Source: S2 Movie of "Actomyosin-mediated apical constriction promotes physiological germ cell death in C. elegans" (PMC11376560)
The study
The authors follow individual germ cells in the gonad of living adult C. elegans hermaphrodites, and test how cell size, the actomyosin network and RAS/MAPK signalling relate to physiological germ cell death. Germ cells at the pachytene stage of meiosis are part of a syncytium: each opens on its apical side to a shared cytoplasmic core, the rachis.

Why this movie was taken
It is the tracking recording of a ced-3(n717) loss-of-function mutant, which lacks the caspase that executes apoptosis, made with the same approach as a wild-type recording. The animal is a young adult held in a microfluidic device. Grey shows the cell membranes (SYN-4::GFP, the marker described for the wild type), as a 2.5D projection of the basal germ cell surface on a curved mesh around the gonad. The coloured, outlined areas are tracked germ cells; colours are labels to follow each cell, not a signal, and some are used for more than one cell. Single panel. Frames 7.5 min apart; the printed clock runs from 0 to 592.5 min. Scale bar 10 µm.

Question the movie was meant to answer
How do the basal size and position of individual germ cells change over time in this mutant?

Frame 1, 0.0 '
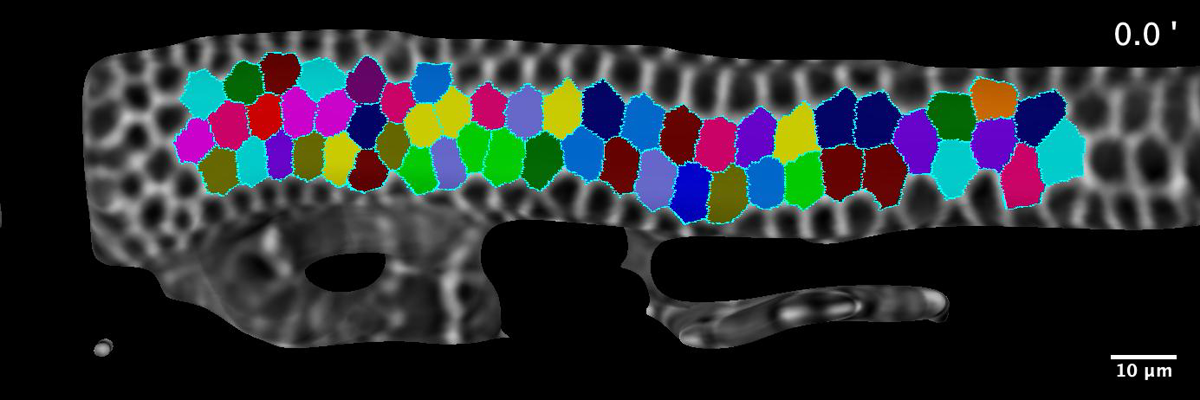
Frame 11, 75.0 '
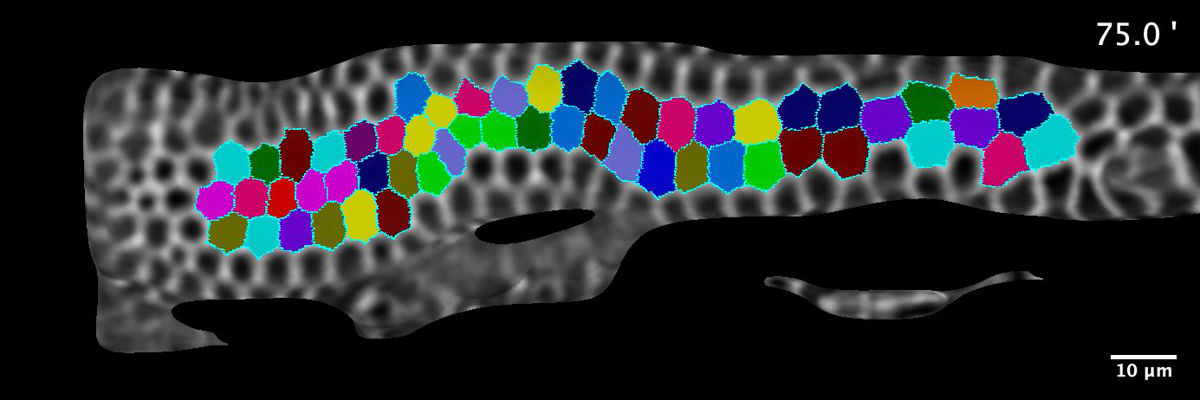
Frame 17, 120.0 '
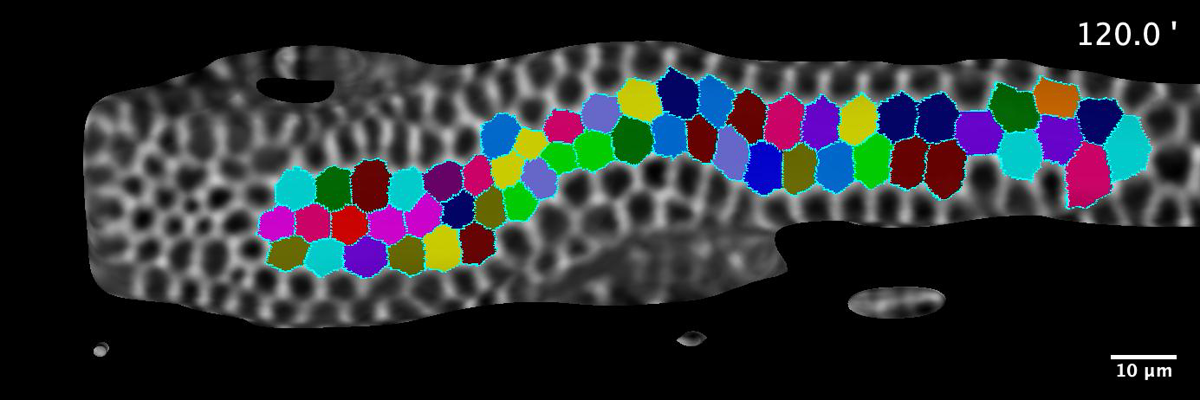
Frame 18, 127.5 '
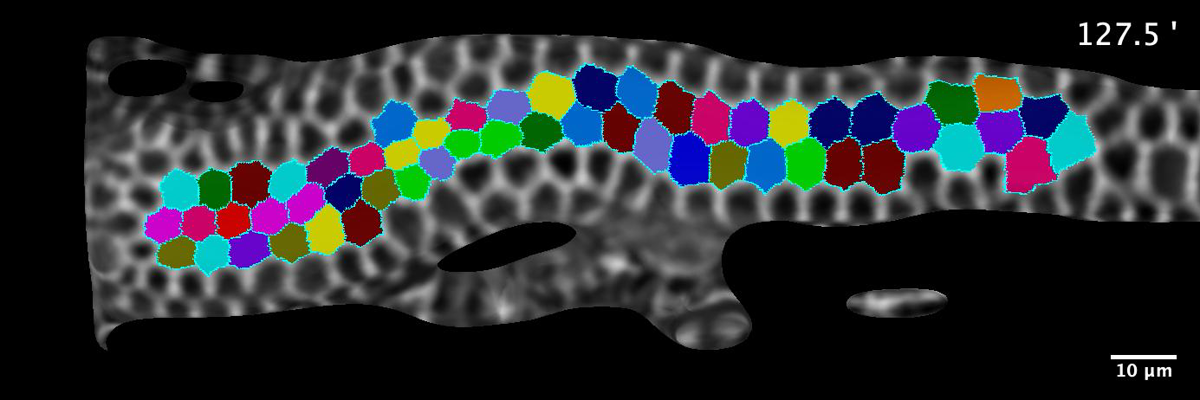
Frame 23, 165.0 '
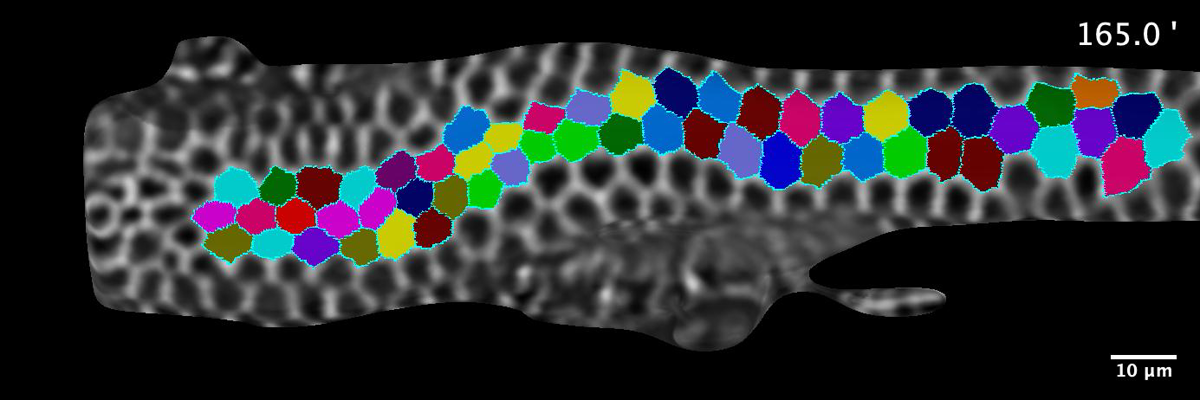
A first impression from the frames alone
Neighbouring germ-cell rows slip in one direction and do not slip back, like a ratchet. Seen: the arm swings both ways many times, yet the upper row ends displaced toward the blunt edge relative to the lower row. One upper/lower pair toward the far end starts almost aligned. By rough reading of the contact sheets it is offset by a few µm at 200-310 min and by roughly one cell width (about 6 µm) at the end. A pair at the top of the slope shifts the same way by about 5 µm. Most of the lasting neighbour exchanges (about 90, 217.5, 375, 442.5, 480 and 487.5 min) fit this sense, and several coincide with strong squeezes. Inference: contacts recover elastically below a limit and yield above it, and reversing loads leave a one-way plastic shear. A gonad twisted about its axis, or rows advancing at different speeds, would supply the bias. The notes list the exchanges but not their cumulative, one-way character.

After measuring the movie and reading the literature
Neighbouring germ-cell rows slowly slide past each other
In one ten-hour recording of a mutant worm gonad, two adjacent rows of meiotic germ cells slid past each other by about one cell and did not slide back, as a slow creep rather than in jumps set off by visible squeezing.

Pachytene germ cells form a single layer around the rachis and move proximally. The first reader claimed that in this ced-3 gonad two neighbouring rows slide past each other one way and never return, and suggested a ratchet driven by the swinging arm.

What limits the claim comes first. The only other tracked movie, a wild type, does not repeat it: its rows shift by +0.18 cell in 375 min, the opposite way, and 4 of its 5 exchanges have the opposite sense. Other arms and animals, and mild myosin depletion, cannot be tested here. This is one animal.

In that animal the slide is real. I tracked the 55 coloured cells and measured where each upper cell sits along the lower row, in cell units and along the local row direction, which removes tilt. Mid-strip, the upper row ends 0.8-1.2 cells further distal; on the distal slope the change is 0.0-0.13 cell, and proximally about 0.55. A search of the whole strip found 8 complete neighbour exchanges, 8 of 8 of one sense, none undone, all on this interface. They are linked events, so I count them as one shear. No core cell jumps by a whole cell between frames. At the top of the slope, about half of the shift the reader saw is tilt.

The ratchet part came out against. Slip accumulates almost linearly, 0.09 cell per hour with R2 0.93 and a pause between about 5 and 7 h. Frame-to-frame strain does not predict a lasting step (r 0.006, p 0.28). In simulation the test would catch a link in 93% of runs if half the slip fell in the ten highest-strain frames. A weaker link, or peaks between 7.5 min frames, stays possible; the largest strain does coincide with one exchange (442.5 min), and strain is larger here than in wild type.

Cause is untested. The lower row lengthens relative to the upper, which suits unequal advance. But cell areas in projection shrink, and the upper row flattens at the edge and loses two cells from tracking, which suits local roll. Twist of the whole arm is unlikely, since the distal slope tilts over 25 degrees without slipping.

The source paper's figures of this experiment plot size against one-axis position, and the text read does not mention row slip. The nearest paper opened describes whole-germline back-and-forth movement. I rate this as ordinary tissue shear by neighbour exchange, in a tissue where I found no earlier description.

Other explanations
1. Ratchet (reversing strain crosses a yield limit and leaves one-way steps), 0.12. For: exchanges persist through large reversible deformation; the 442.5 min exchange is at the largest strain; strain is larger here than in wild type (median 0.123 against 0.094; 90th percentile 0.30 against 0.20), where slip is smaller. Against: strain against lasting step r = 0.006; the ten highest-strain frames step -0.073 against -0.064 overall, p 0.28; exchange frames rank from the 3rd to the 99th percentile of strain. In simulation the same test detects the link in 93% of runs if half the slip sits in those ten frames (3% false hits). Not excluded: a weaker link, or strain peaks between the 7.5 min frames.
2. Row tilt or arm swing read as slip, 0.05 for the core. It does explain about half the shift at the top of the slope, but not the other pairs or the exchanges.
3. Whole-arm twist as main cause, 0.1. The distal slope tilts by 25-28 degrees with almost no slip in the row frame. That twist should give slip of the other sign is my geometry, not a test.
4. Local roll pushing the upper row over the top edge, 0.35 as main driver: cells flatten, 1 and 3 leave, 16 and 25 come to lie between 53 and 30. It does not alone set the along-row direction.
5. Tracking error, 0.03: changes are gradual and match the grey membranes.

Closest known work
Nearest opened: PMC6224597 (by keyword). It notes large back-and-forth movement of the whole germline from sheath contraction at ovulation and says the corset helps the germline keep its architecture. Same: reversible loading of this tissue. Left as new: a lasting one-cell slip between two rows by exchanges, in one animal. The passages read do not describe germ-cell exchange, and its model fixes the basal side.
PMC8548275 (by keyword): germ cell velocities and rachis flux in a one-dimensional model; proximal flow is the same, differences between rows are not treated.
PMC8061695 (by keyword): review of mechanical ratchets and yield thresholds, including C. elegans embryo elongation; same idea, different tissue, and the threshold link is not found here.
PMC10284850 and PMC8211246 (search result only): T1 exchanges in model tissues.
Searches in checks gave no report of row slip in the adult germline; they cover titles and abstracts only.

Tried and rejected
Two earlier trackers failed: one lost identities at several frames, one timed out; the third kept all identities in S2 apart from one brief reappearance at frame 76. Image-x offset was rejected because tilt doubles it on the slope. Detrended slip against strip length, area, row spacing and tilt: correlations 0.04-0.22 in size. Strain-step coupling: none found, with power checked by simulation. Search for the same slip in wild type: small and opposite. Three of the four opposite wild-type exchanges (16/47, 30/46, 12/48) involve a cell later lost from tracking, so cell loss may have helped them. The wild-type tracks are less secure: some matches are up to 35 px off.

